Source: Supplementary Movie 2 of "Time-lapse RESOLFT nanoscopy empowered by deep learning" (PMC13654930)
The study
The authors combine MoNaLISA, a parallelized form of RESOLFT super-resolution microscopy that uses reversibly switchable fluorescent proteins, with deep-learning image restoration, and test it on several structures in cultured human cells.

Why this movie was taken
It applies one of the denoising networks to actin in living U2OS cells (written U20S on the frames) expressing LifeAct-rsEGFP2, a switchable green fluorescent label for actin. The single channel is shown in a black-blue-white scale, brighter meaning more signal; intensity is normalized for display. Frames labelled "Raw Data" are the recorded images; frames labelled "HDNsup" are the output of a supervised denoising network trained on fixed cells with the same label, so fine texture there is a network prediction. The movie includes a wide field (scale bar 10 µm) and a zoomed-in region (scale bar 2 µm). The time-lapse has 50 frames, about 5 s apart; the clock appears to be min:s and reads 04:01 at the end. Video frames repeat, and the same period may be shown more than once.

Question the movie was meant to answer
What can be seen of the actin meshwork over time in a living cell, in the raw and denoised images?

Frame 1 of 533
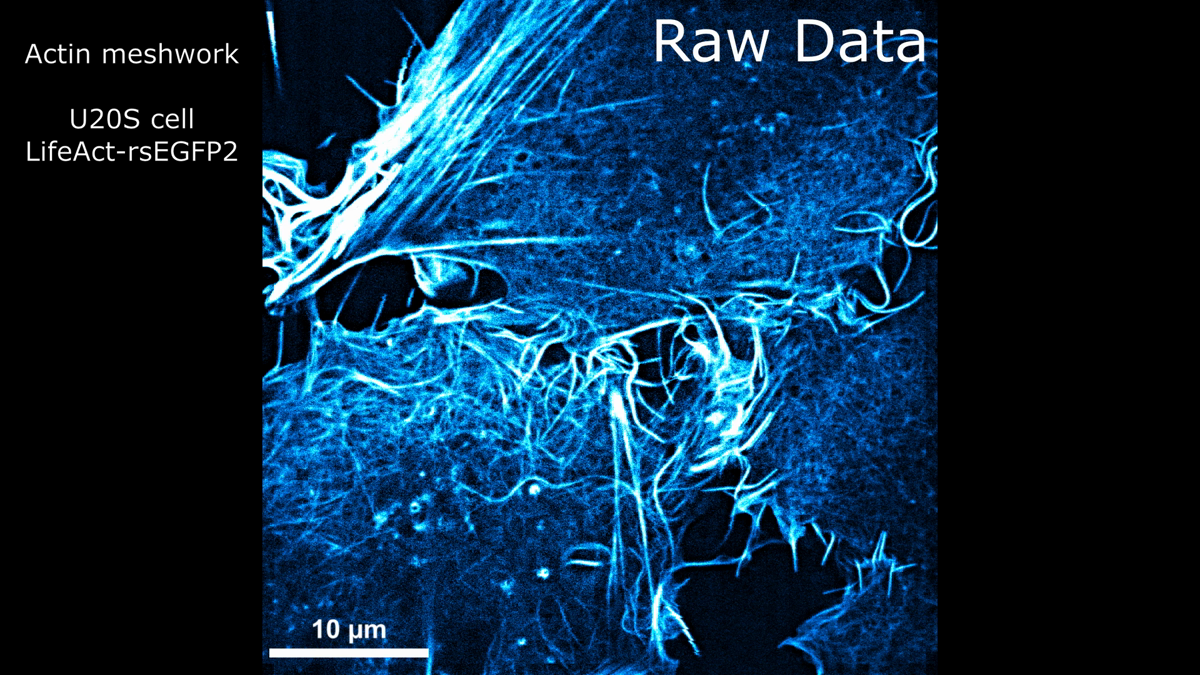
Several neighbouring U2OS cells appear to meet here, each dividing its actin between thick bundles that can carry tension and a fine cortical meshwork under the membrane. LifeAct is a short peptide that binds filaments reversibly, so its signal tracks local filament density but does not identify the crosslinkers or motors present. In cells generally, Arp2/3 and formins nucleate filaments, cofilin helps disassemble them, and myosin II pulls on them, so a network can keep its shape while its subunits turn over within seconds to minutes. Frames about 5 s apart over four minutes should show which parts remodel and which persist.

At this starting point, the upper cell holds a dense array of parallel bundles, probably contractile stress fibres, converging on a very bright, branching mass at its edge. Away from them, the cells' broad, flat regions carry a fine, felt-like mesh, coarser and more tangled in the lower-left cell. Where the cells adjoin, curved bundles crowd the borders, and thin actin processes cross or project into cell-free gaps. These could be filopodia or retraction fibres; only their movement could help separate the two. Small bright rings and spots in the lower cell may be actin around vesicles or membrane ruffles. Because these are raw data, grain limits how far the finest mesh can be traced.

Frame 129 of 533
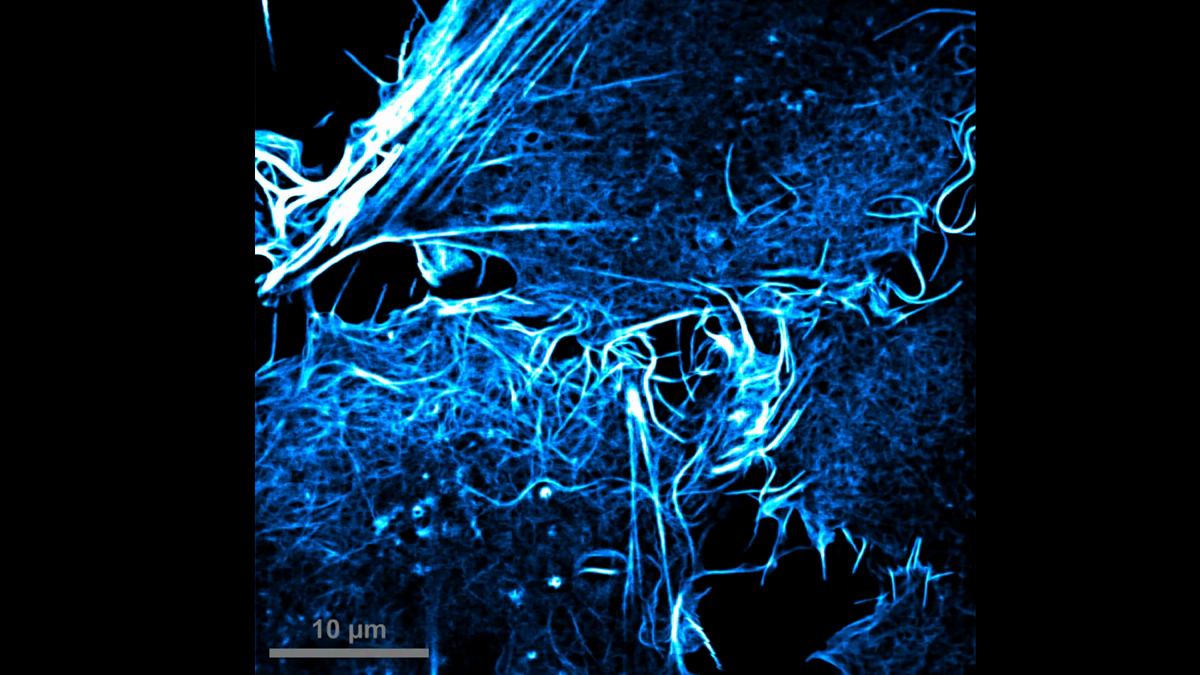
The cells have not visibly remodelled: every bundle, loop and process keeps its arrangement, so this is most likely the same moment shown first raw and then denoised, and it says nothing yet about actin turnover or stability.

With the grain suppressed, the cortex of the upper and right-hand cells looks like a continuous net of short, interlinked strands around small gaps. That fits a crosslinked sheet that supports the membrane, although the finest strands and gaps are the network's prediction. The lower-left cell's longer, more tangled strands are already visible in the raw image, so the difference between the cells' actin is better supported.

Where the right-hand cell faces the gap, its edge dips inward between pointed, actin-rich tips. Such scalloping is typical of an edge under tension between adhesions, which slightly favours retraction fibres there, but filopodia remain possible until movement is seen.

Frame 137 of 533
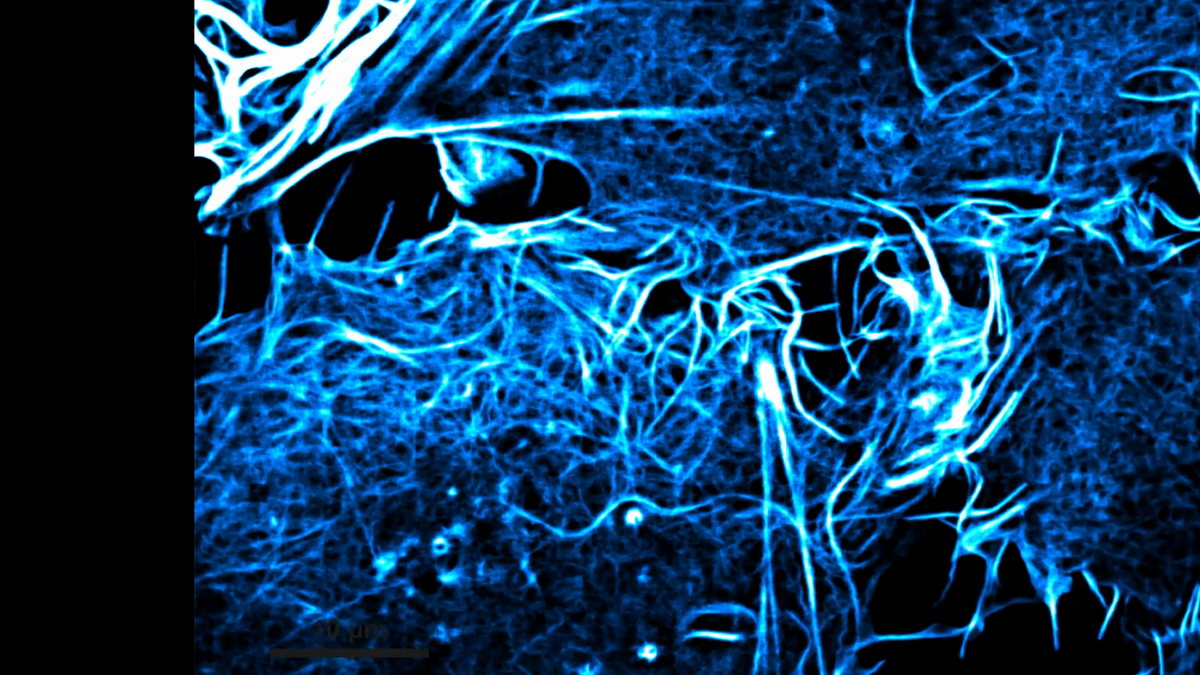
The actin has not remodelled here: the view enlarges a single moment, so bundles and gaps look bigger without the cells having spread, and turnover still cannot be judged.

The closer view does bring out differences in mechanical state. Along the gap between the upper and lower-left cells, a thick bundle follows the upper cell's smoothly arched free edge, as expected where contractile actin carries tension between anchored points. The straight paired bundles running down from the junction are also probably taut. By contrast, a thin bundle in the lower-left cell meanders past a bright spot, which suggests that it is slack or held at several points by the surrounding mesh.

In the central gap, short, thin processes branch off or cross between curved bundles. They could be remnants of contact left as the cells pulled apart, or protrusions exploring the space; only extension or shortening over time would distinguish these.

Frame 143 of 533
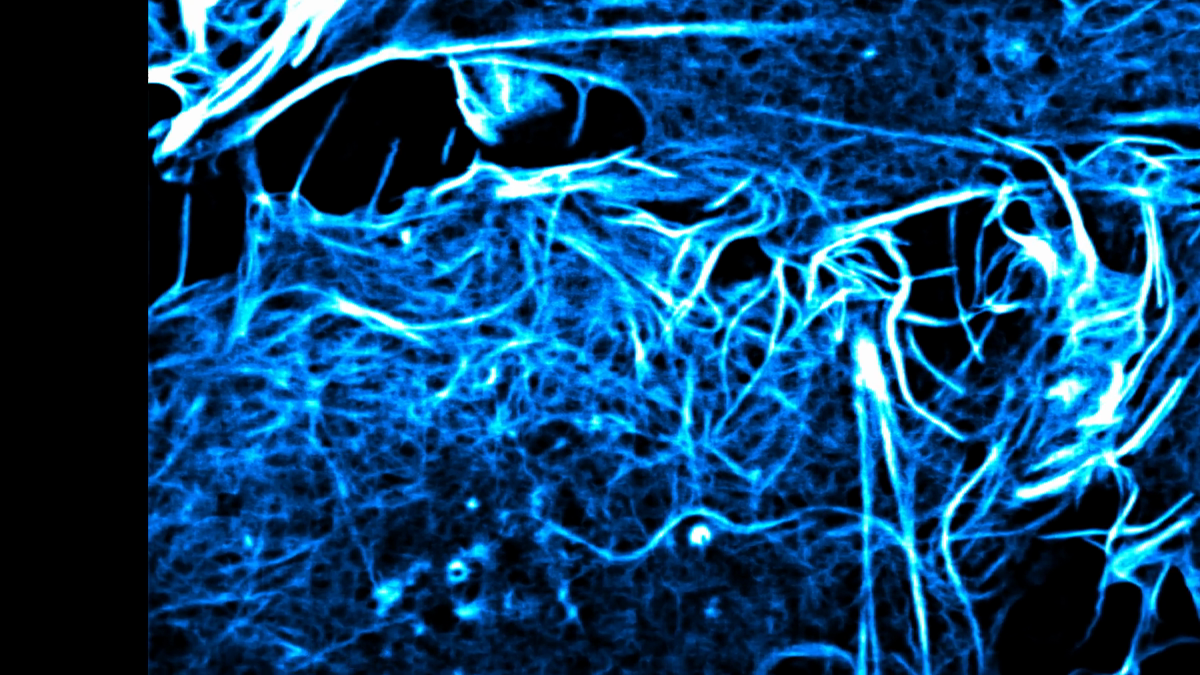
The actin still has not remodelled: the same processes, crossings and bright spots persist as the view magnifies this one moment, so nothing here measures growth, contraction or turnover.

What can be added is how the cells remain linked across the gap between the upper and lower-left cells. A few thin, nearly straight actin processes span part or all of it, and a small actin-rich flap with a brighter margin hangs from the upper cell's arched edge. Straight processes between concave edges would fit retraction fibres or tethers left as neighbours separated, though filopodia can look the same in a still.

In the lower-left cell, one small ring has a clear dark centre of about 0.2 µm and is roughly 0.7 µm across, while the spot beside the meandering bundle is nearly filled in, with only a small off-centre notch. The ring would fit actin around a vesicle or a small membrane ruffle, but without a membrane marker its identity is a guess.

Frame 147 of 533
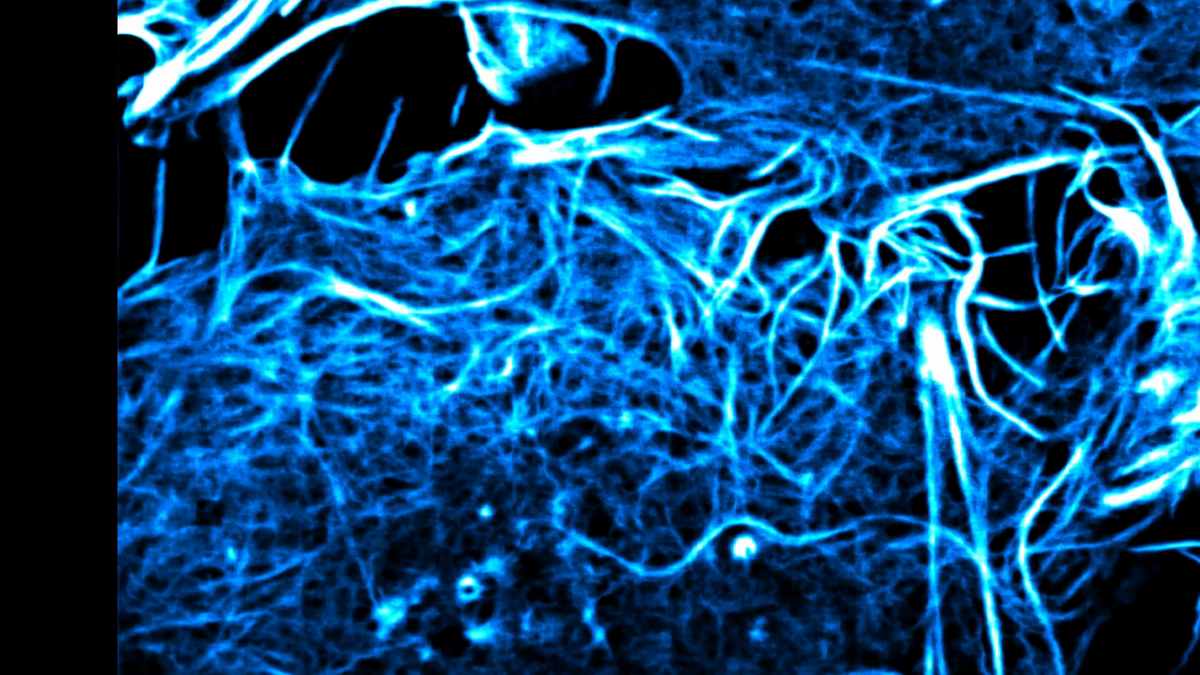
The actin is still held at one moment: every bundle, crossing and ring keeps its place relative to its neighbours as the view enlarges, so there is again no evidence about turnover or contraction.

The enlargement does show how force might be anchored at the junction. The two straight bundles in the lower-left cell converge on a thick, very bright head just below the cell border and thin out away from it. Stress fibres in other cells often end this way at focal adhesions, where many filaments gather and integrins pass tension to the substrate. An adhesion here is a guess, since no adhesion protein is labelled.

The meandering bundle arches closely around the bright spot, as if deflected by it or attached to it. The spot's small, off-centre notch suggests it could be a compact relative of the nearby ring, such as an actin-coated vesicle.

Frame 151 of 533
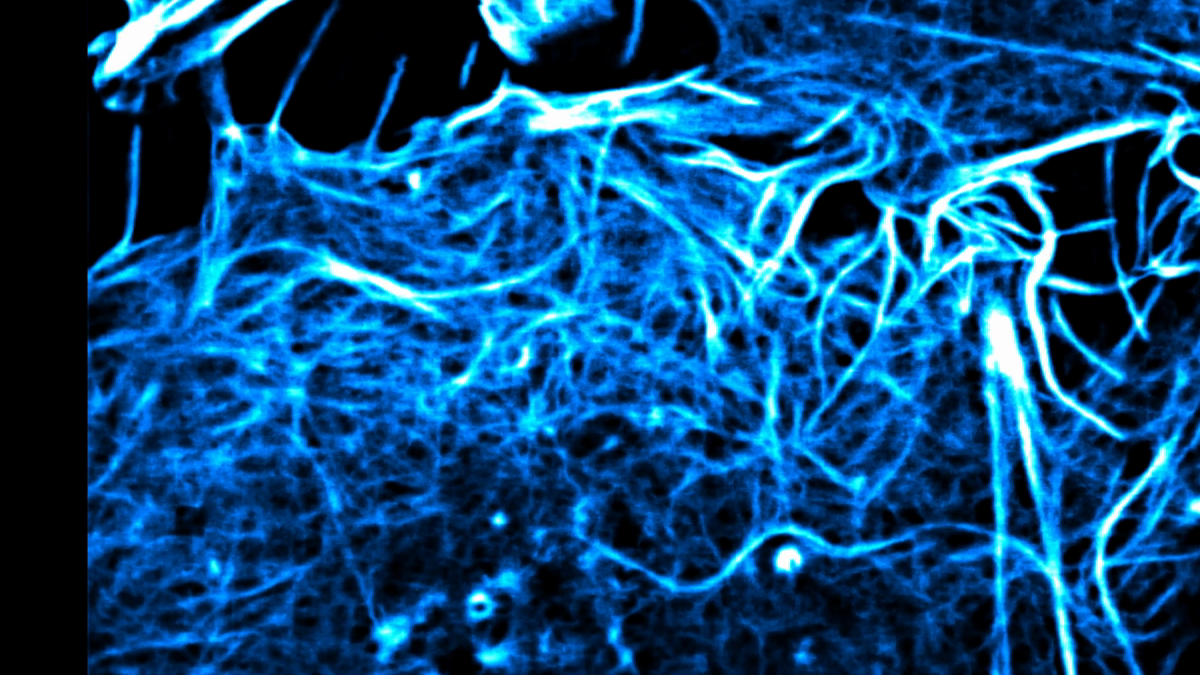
The actin has still not remodelled: the processes, crossings and ring keep their relative positions as the view enlarges, so this remains one moment and gives no growth or contraction rates.

The enlargement does hint at how load may be shared around the gap beside the bright bundle head. A thick curved bundle borders the gap and gives off thin side processes, and it bends toward the upper one at a brighter attachment point. In a flexible bundle, such a kink is expected if the process is pulling on it, which slightly favours tethers or retraction fibres there. A branch point where filaments were already bundled at an angle would look similar, however. This upper process meets another thin strand deeper in the gap, whereas a lower one seems to end freely. A free end would suit a filopodium or a broken tether, or a strand that leaves the focal plane, so the processes in this gap need not all have the same origin.

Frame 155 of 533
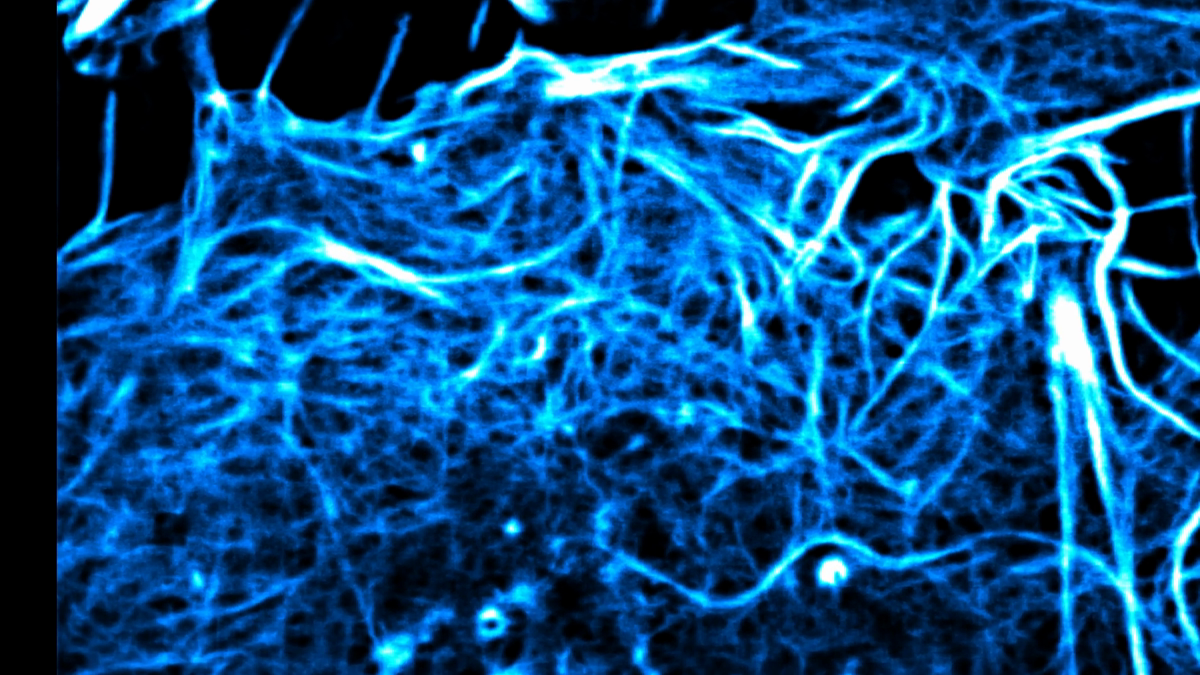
The actin has not remodelled: bundles, branch points and the bright spot keep their relative positions as the view enlarges, so this is probably still one moment and gives no rates.

The enlargement does bear on where the paired stress fibres pass their tension. Their thick head stops short of the curved bundle bordering the gap, with a narrow, actin-poor strip between them. That favours an anchor to the substrate, such as a focal adhesion, over a direct pull on the border bundle, although links that are dim or lack actin would be missed. The head is saturated in the display, so its filament density cannot be compared with neighbouring bundles.

Inside the arch, by contrast, several thin bundles fan out from a bright node and some join the border bundle, so that corner may share load as a linked framework. The lowest process in the gap also appears separate from the border bundle, so my calling it a side branch was too firm.

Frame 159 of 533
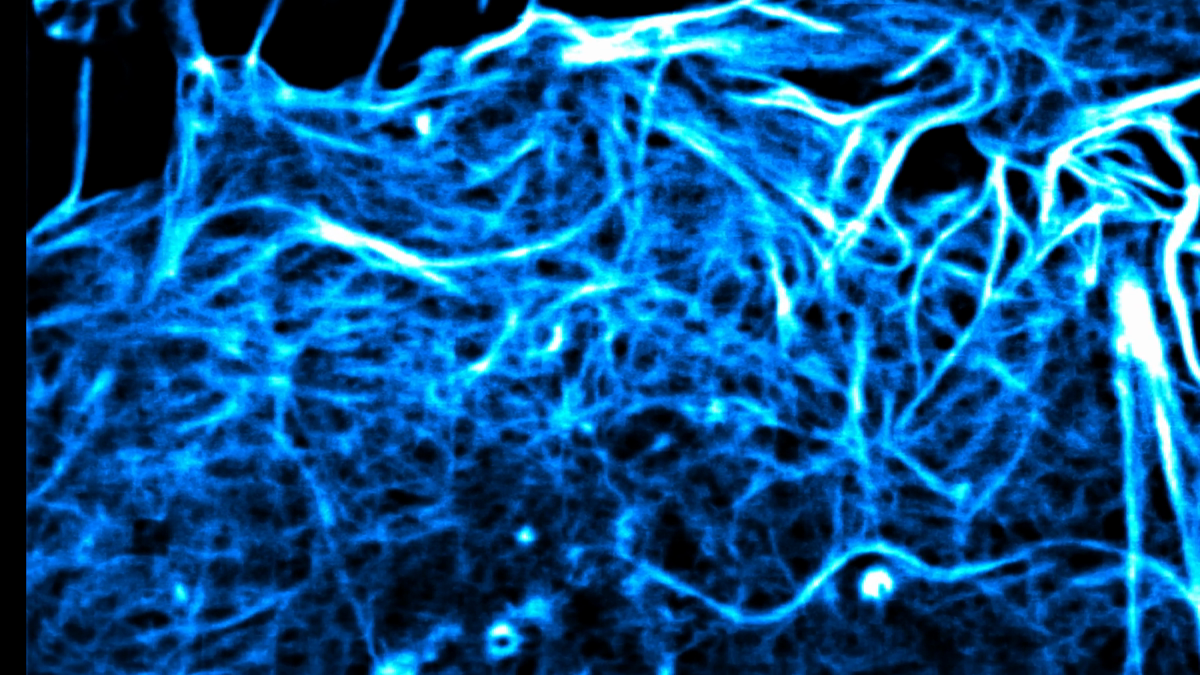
The actin has not remodelled: the nodes, bundle crossings and ringed spots keep their relative positions as the view enlarges, so this still gives no rates of turnover or contraction.

The enlargement does show that the lower-left cell's cortex is not uniform. Near the gap, long strands overlap densely and some radiate from small bright nodes, resembling the actin asters or crosslinked foci described in other cells. Deeper in, around the ring and spots, the mesh is sparser. That could be a thinner cortex, or one that partly leaves the focal plane where the cell body thickens. One square-edged dark patch is probably an imaging or processing artefact rather than a cortical opening.

The meandering bundle passes the first of the paired stress fibres without visibly bending it, so the two may lie at different heights or be only weakly linked. It meets the second fibre farther along, where a connection remains possible.

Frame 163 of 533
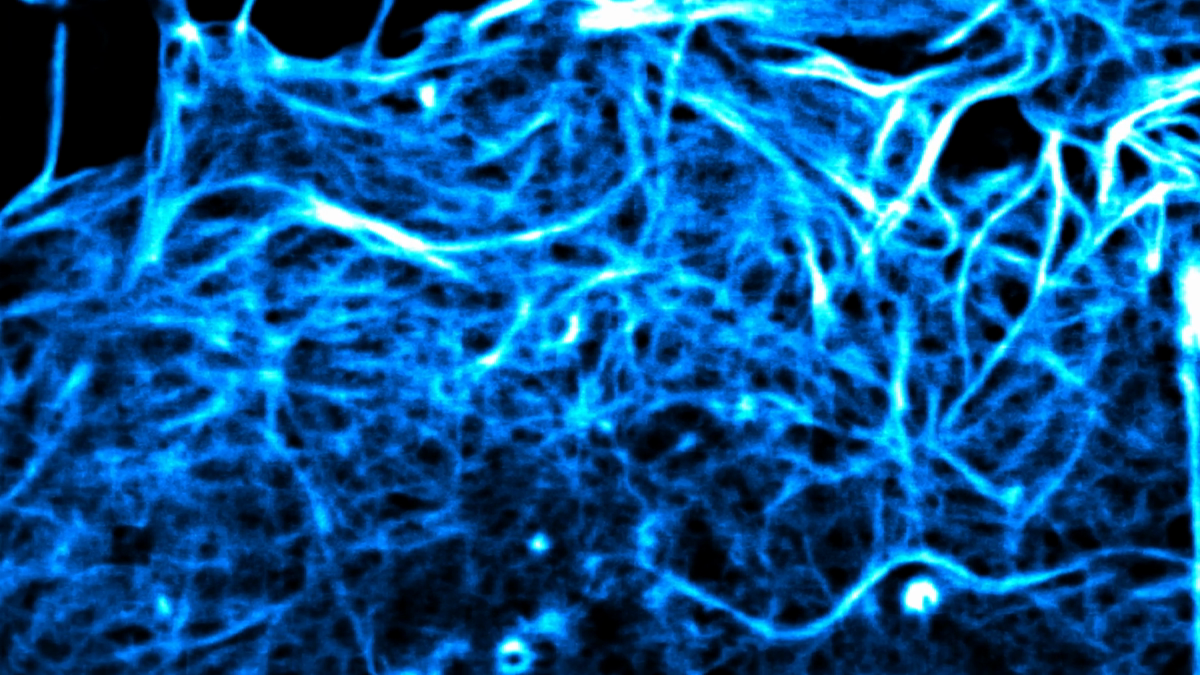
The actin has not remodelled: the branch points, bundles and small gaps keep their arrangement as the enlargement continues, so we still cannot judge turnover, contraction or protrusion.

The closer view does show two kinds of edge around the small, actin-poor opening near the cell border. A thick, smoothly curved bundle bounds one side, as expected for a contractile cable under tension. The side facing the lower-left cell instead has a soft fringe that fades into the opening. Such a fringe could be a thin sheet of short, branched filaments, as in a lamellipodium or ruffle, but it could also be a membrane fold lying partly out of focus.

From a bright node beside the opening, several bundles splay into the lower-left cell, and the longest narrows as it enters the mesh. That shape would let force from the border spread into the cortex rather than end at one anchor, although direct filament connections cannot be confirmed here.

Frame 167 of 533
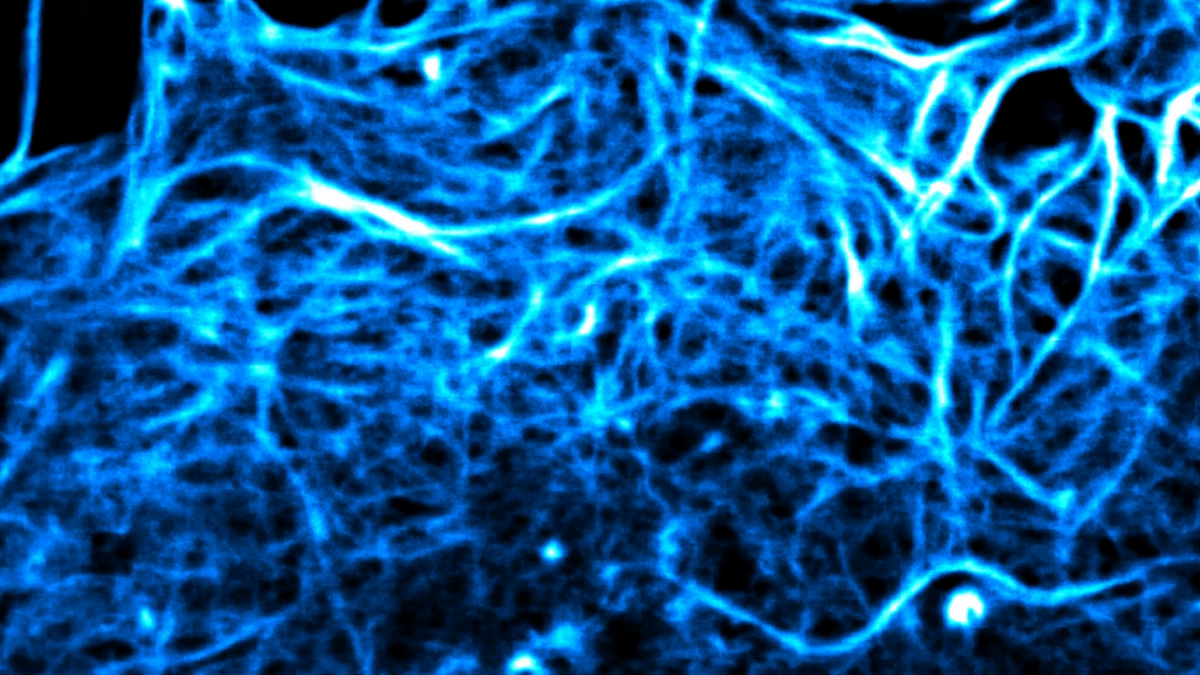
The actin has not remodelled: the splayed bundles, loops and small gaps keep their relative positions as the view enlarges, so turnover and contraction still cannot be judged.

The closer view does suggest that the bundles leaving the bright node beside the opening carry unequal load. The longest runs nearly straight into the lower-left cell, as a taut bundle would, while its neighbour bows and thins. Beside the thick border cable, another strand curls into a hook, which would fit a slack or buckled bundle, or one wrapped around something unlabelled. My idea that force spreads through the whole splay therefore fits the straight bundle best. That bundle fades out close to a second meeting point of strands in the cortex, so it might link border and cortex, but no continuous connection is resolved.

Two rounded, actin-poor gaps lie against the same bundle. They could be openings in the mesh or places where vesicles exclude filaments.

